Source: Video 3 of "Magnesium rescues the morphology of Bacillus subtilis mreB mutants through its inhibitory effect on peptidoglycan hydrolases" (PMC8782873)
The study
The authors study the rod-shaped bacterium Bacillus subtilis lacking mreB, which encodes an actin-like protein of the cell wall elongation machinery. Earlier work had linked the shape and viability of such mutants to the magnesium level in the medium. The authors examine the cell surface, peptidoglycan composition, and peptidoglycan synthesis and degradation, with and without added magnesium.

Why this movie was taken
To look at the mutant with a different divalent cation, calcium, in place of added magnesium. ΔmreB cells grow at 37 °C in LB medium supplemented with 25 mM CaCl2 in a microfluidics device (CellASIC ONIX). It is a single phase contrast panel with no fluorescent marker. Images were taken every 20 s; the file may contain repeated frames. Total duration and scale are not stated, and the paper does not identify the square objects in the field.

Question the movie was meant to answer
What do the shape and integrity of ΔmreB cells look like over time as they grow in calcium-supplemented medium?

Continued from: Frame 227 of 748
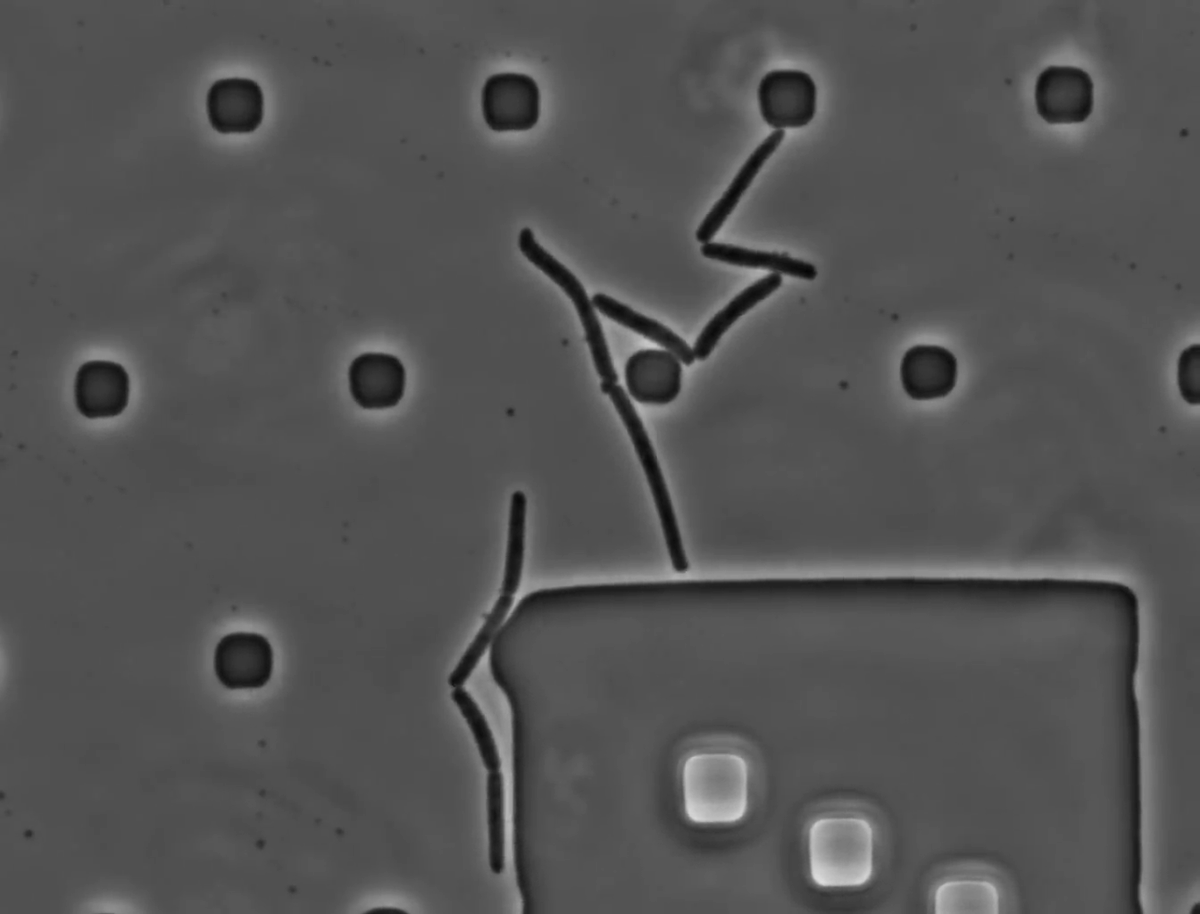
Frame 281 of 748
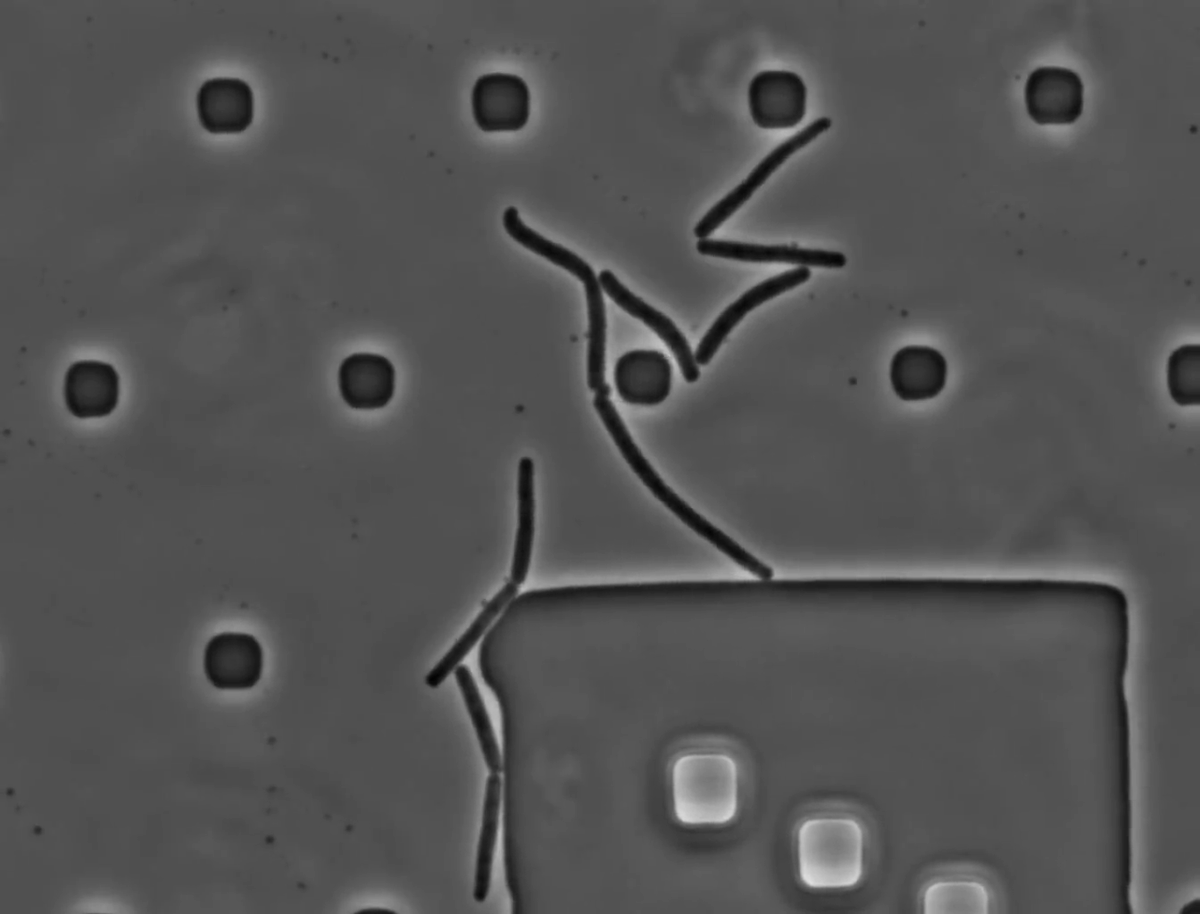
The mutants keep growing as rods, and the lower pair is now coming apart at its original junction. Early in the interval one sister's pole starts to slide past the other's, and by the end it juts well beyond it, so hydrolases have probably cut the last shared wall there, with growth against the chamber helping to push the poles apart. Every cell lengthens by roughly 20–30% without evident widening, bringing the total to a little over three times the starting length at a similar fractional rate.

The long rod's lower daughter reaches the chamber boundary early, straightens, then bows the opposite way as its trapped pole slides along the edge. A reversed curve at even width fits a growing cylinder bending under compression better than a fixed wall defect. The upper daughter folds more sharply near mid-length, where a neighbour's pole touches it; this could be contact alone or a new septum.

The inner upper-chain cell likewise curves around a pillar. No cell bulges or lyses.

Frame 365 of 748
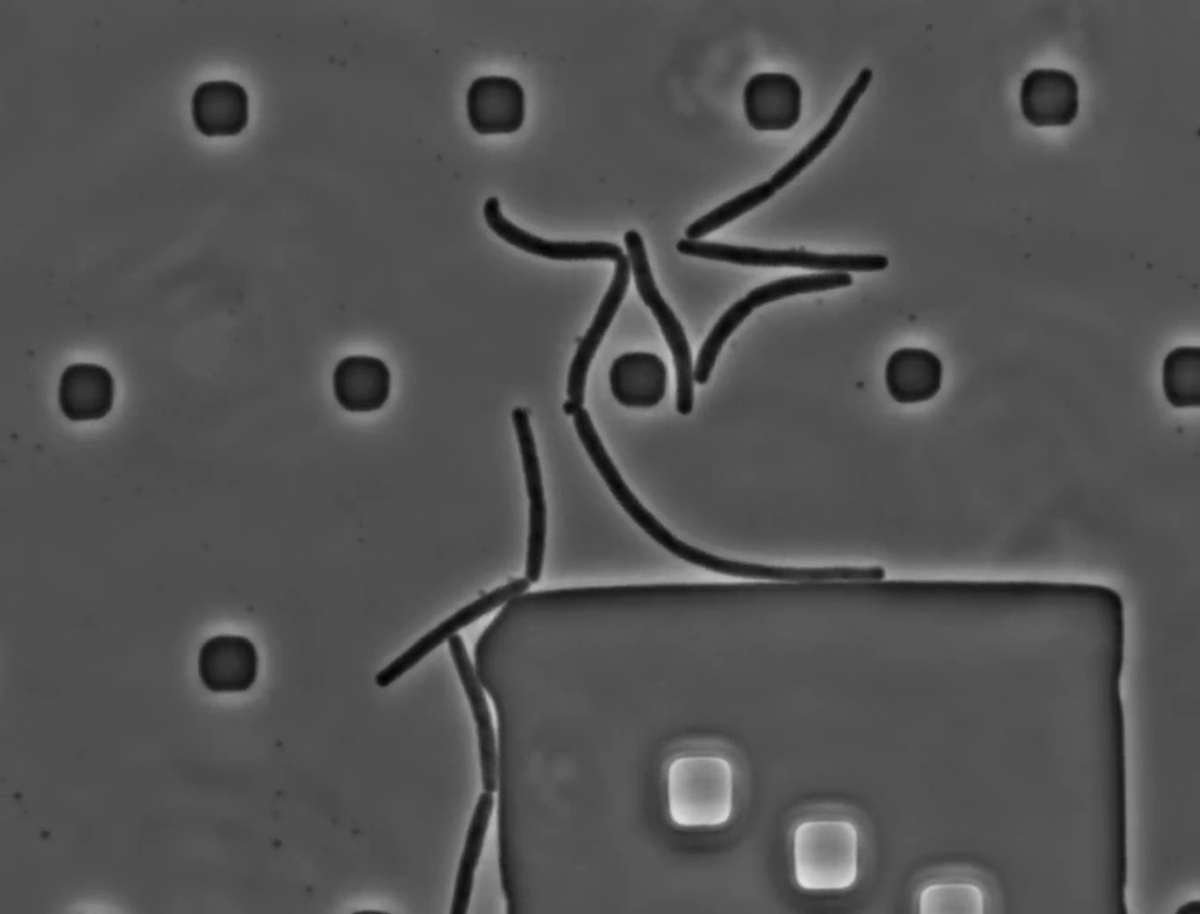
The mutants keep elongating as rods in calcium medium. Fully visible cells lengthen by roughly 35–45% without obvious widening, reaching over four times their starting length at much the same fractional rate. Most of the wall must therefore be new, so inherited shape is now an unlikely explanation, although there is still no untreated control here.

The long rod's lower daughter bends progressively as its far pole slides along the chamber boundary, until its end lies flat against the edge. Its even width through this bend fits a growing cylinder under compression. Its upper daughter folds to about a right angle at mid-length, which strengthens the case for a septum there, although a neighbour's pole still presses nearby.

The outermost upper cell gains a bend and faint notch about two-fifths along its length, away from pillar contact, probably a new septum. The two inner upper-chain poles overlap side by side, and the lower sisters slide further apart, supporting separation. No visible cell bulges or lyses; the lowest cell grows out of view.

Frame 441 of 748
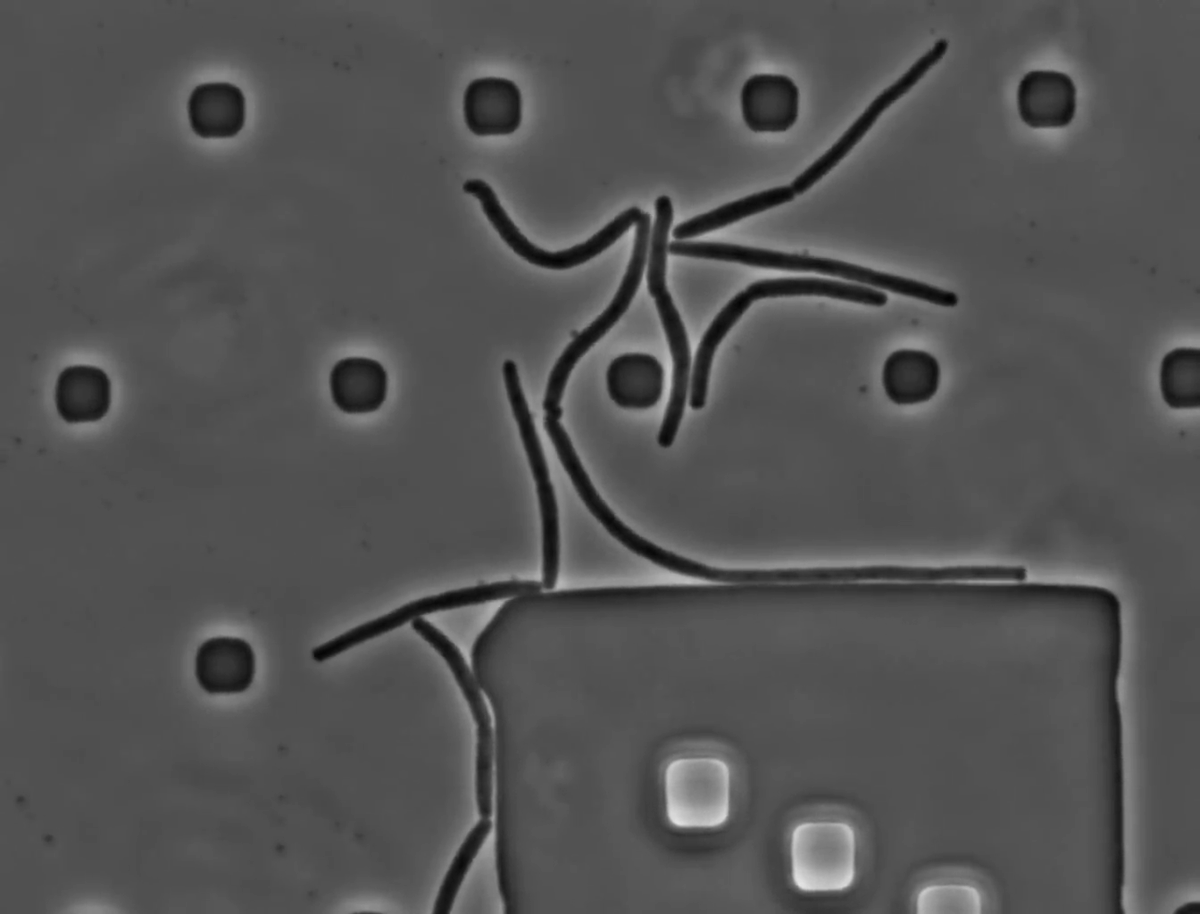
The mutants keep elongating in calcium with no bulging or lysis. Fully visible cells lengthen by roughly 30–40% at nearly constant width and a similar fractional rate, reaching about six to seven times their starting length, so nearly all the wall must be new.

In the outermost upper cell, the notch sharpens into a clear step, strengthening the case for a splitting septum. Both arms lengthen in similar proportion, fitting wall insertion throughout. The longer arm straightens, suggesting that its bow was reversible bending rather than a fixed wall defect.

The long rod's upper daughter folds gradually into an acute V whose arms still meet at a tight hairpin. So sharp a fold supports a septum there, but separation is unproven. The bead-like body persists between its pole and its sister's, where it has been since that septum began to split; it could be a small compartment or debris. An inner upper-chain cell gains a kink beside this V, either from contact or an early septum. The lower daughter lies flatter along the chamber edge, while the lower sisters slide further apart.

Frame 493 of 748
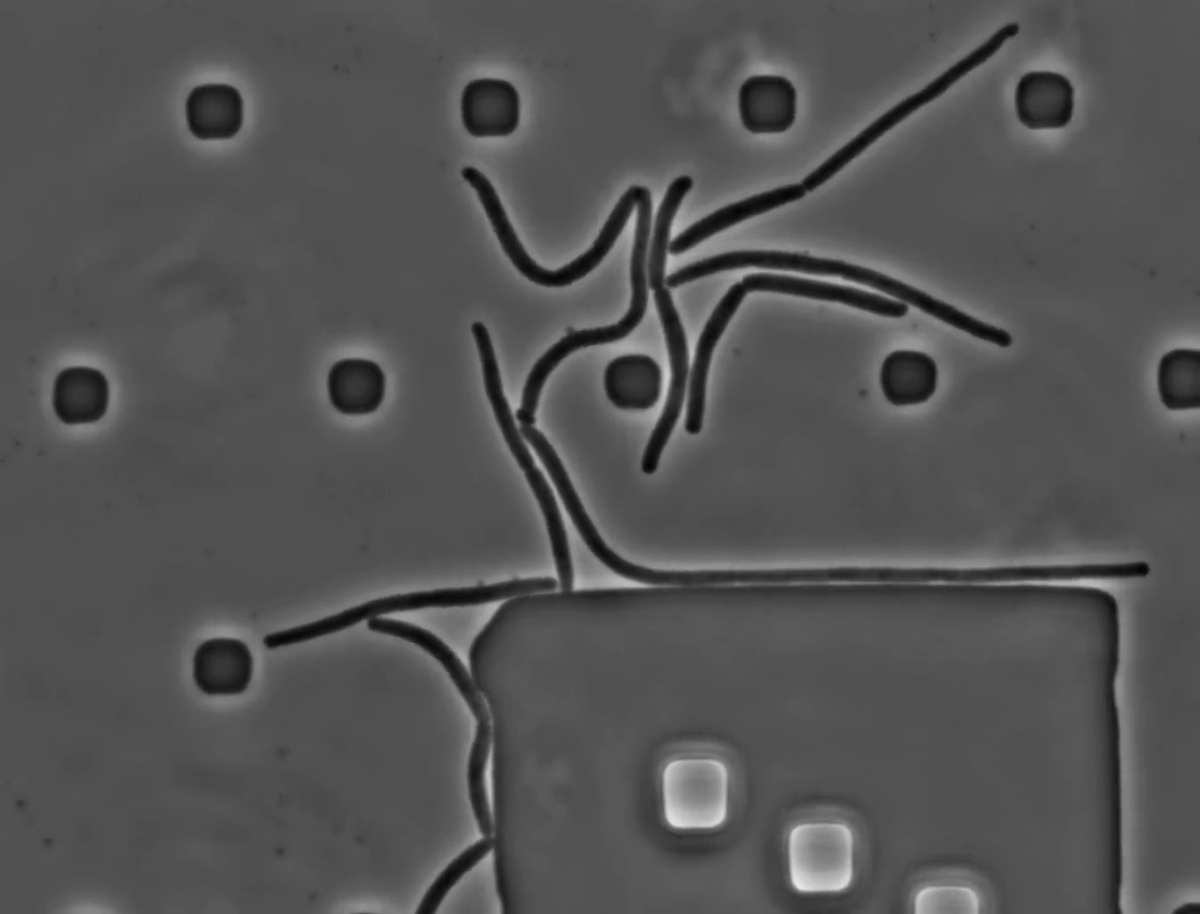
The mutants keep elongating as intact rods in calcium, and neighbours now bend them more than before. Fully visible cells lengthen by roughly 20–30% without clear widening, reaching seven to nine times their starting length at a similar fractional rate.

The long rod's upper daughter shows this best: the inner arm of its V is pushed into a nearly right-angled S beside a pillar. Its even width suggests a growing cylinder buckling between obstacles rather than a weak spot bulging. The V's arms still seem to meet at a tight hairpin, so their separation remains unproven. The lower daughter's far end lifts off the chamber edge, then settles back as it slides past the corner, fitting reversible bending.

The kink in the inner upper-chain cell becomes a stepped joint, and its neighbour's smooth bend becomes a sharp corner, both probably splitting septa. The lowest chain bows away from the chamber edge between two joints, probably under growth compression. No visible cell lyses.

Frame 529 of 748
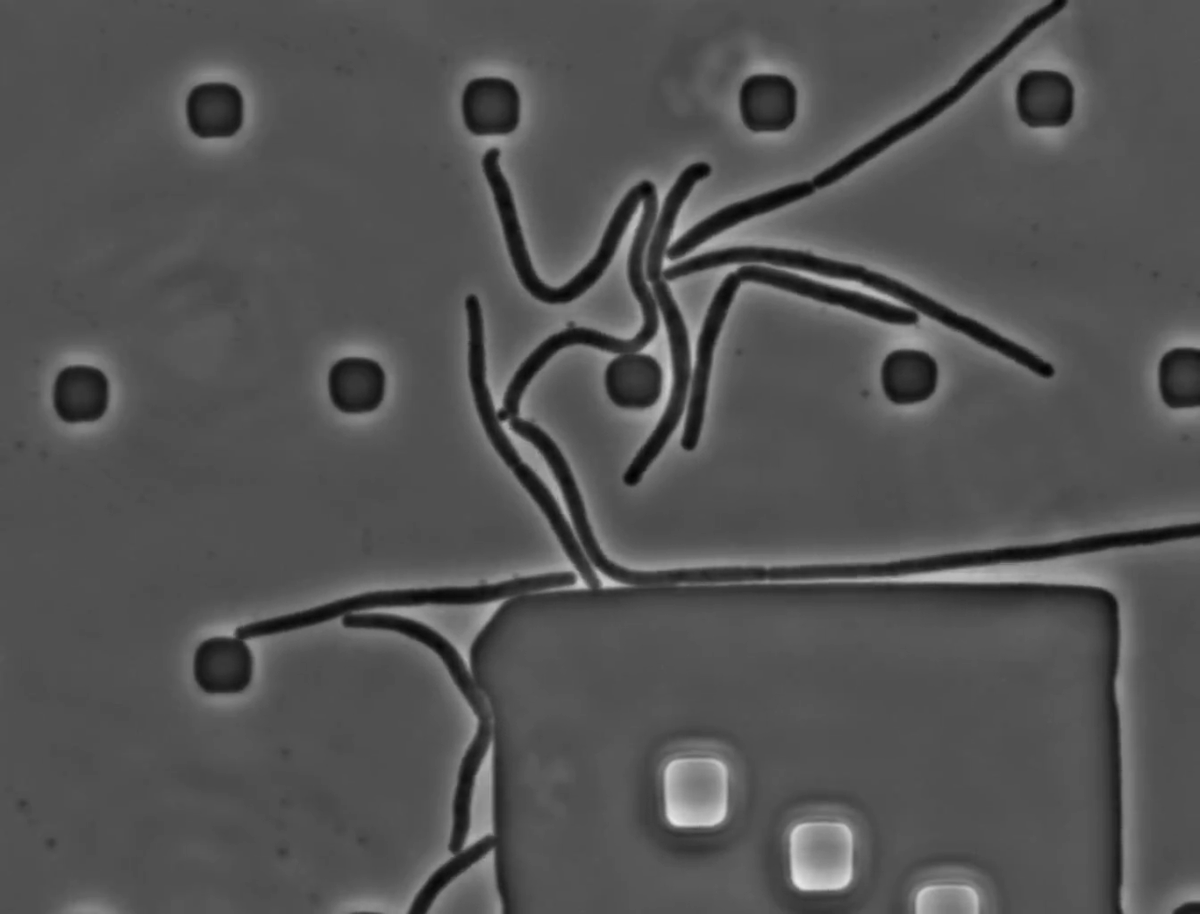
The lowest chain comes apart abruptly at one joint, after septal hydrolases have probably cut the last shared wall. Until late in the interval its inner segment stays bowed against the chamber edge. Then its pole swings outward past its neighbour's, and the segment becomes nearly straight. This sudden release supports stored growth compression and shows that the bow was largely elastic bending of a sound cylinder rather than a fixed wall defect.

The long rod's upper daughter instead stays trapped: its S deepens gradually until the bend presses onto a pillar, yet its width stays even. Its lower daughter bends more tightly where it meets the chamber edge, while the far part lifts away and grows out of view. A faint notch along the edge may mark a new septum.

Measurable segments lengthen by roughly 10–17% without clear widening, at about the earlier rate. No visible cell bulges or lyses, so wall synthesis and cutting still appear balanced in calcium.

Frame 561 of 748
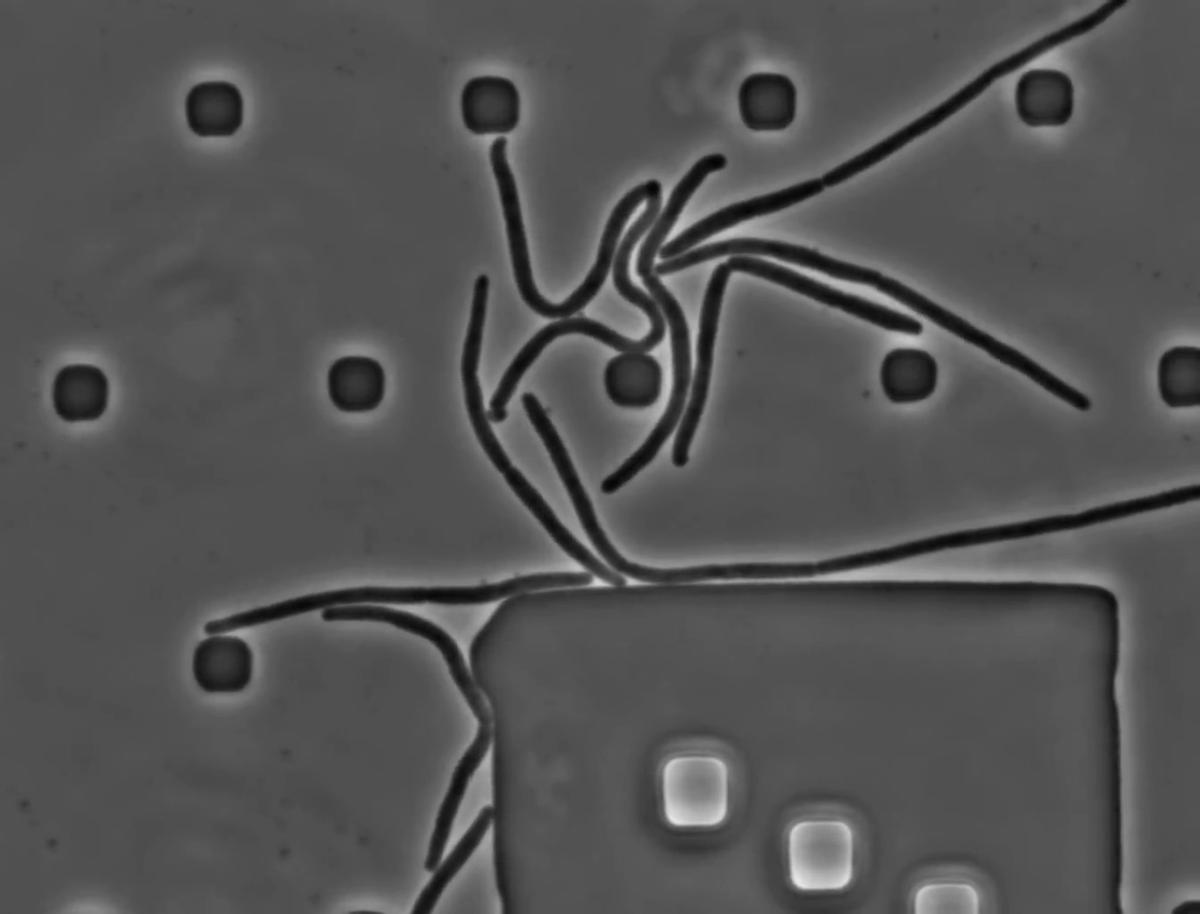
The long rod's two original daughters now come apart, so hydrolases have probably cut the last wall linking their poles. Midway through the interval, the lower daughter's hooked end moves away from its sister's pole and straightens over a few frames, then slides past it. This again suggests elastic release of a sound cylinder, although the poles could have been held only by contact. The bead-like body stays at the upper daughter's pole, but its identity remains unclear.

The upper daughter is still confined. Its S tightens into a narrow loop and its outer arm comes to rest against its own inner arch, yet its width stays even. Along the chamber edge, the lower daughter's faint notch becomes a shallow angle between straighter segments, strengthening the case for a septum there.

Measurable segments lengthen by roughly 10–15% without obvious widening, reaching about nine to ten times their starting length. All visible cells remain phase-dark, with no bulging or lysis in calcium.

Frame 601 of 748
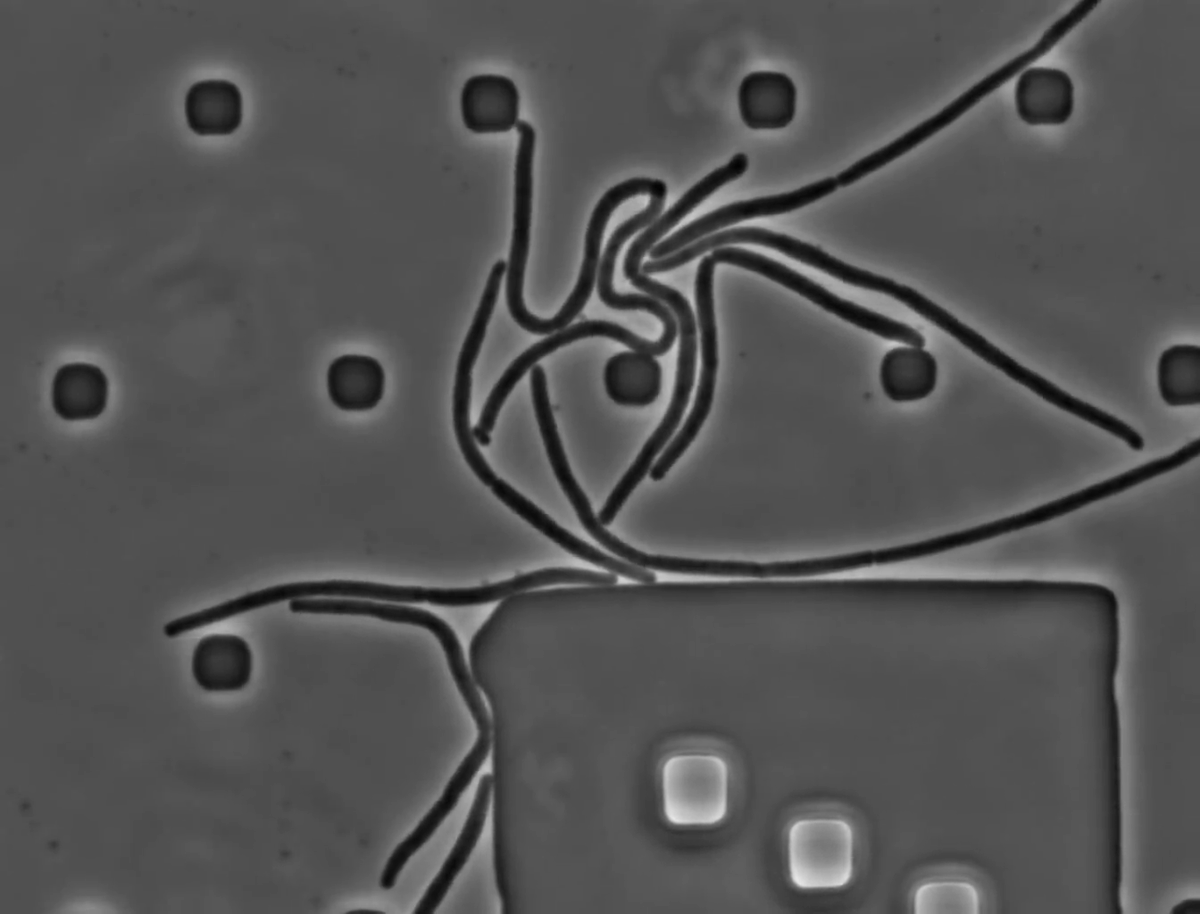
The crowded mutants keep adding sidewall at about the earlier rate, and because they cannot spread freely they bend. Measurable segments lengthen by roughly 12–16%, reaching about ten to eleven times their starting length. The upper daughter shows the strain best: its U and S tighten gradually, its outer pole slips around a pillar's corner, and the neighbouring cell folds into a matching curve beside it. Both keep an even width, fitting cylinders that buckle while their walls hold.

The lower daughter's near end is touched by an inner upper-chain pole late in the interval, while its far part rises off the chamber edge. The shallow angle I read as a septum opens into a smooth arc, so it is not a free hinge; a faint pale notch persists, perhaps a septum whose outer wall is unsplit. The outermost upper cell gains a kink against a pillar, from contact or division.

No visible cell bulges or lyses in calcium.

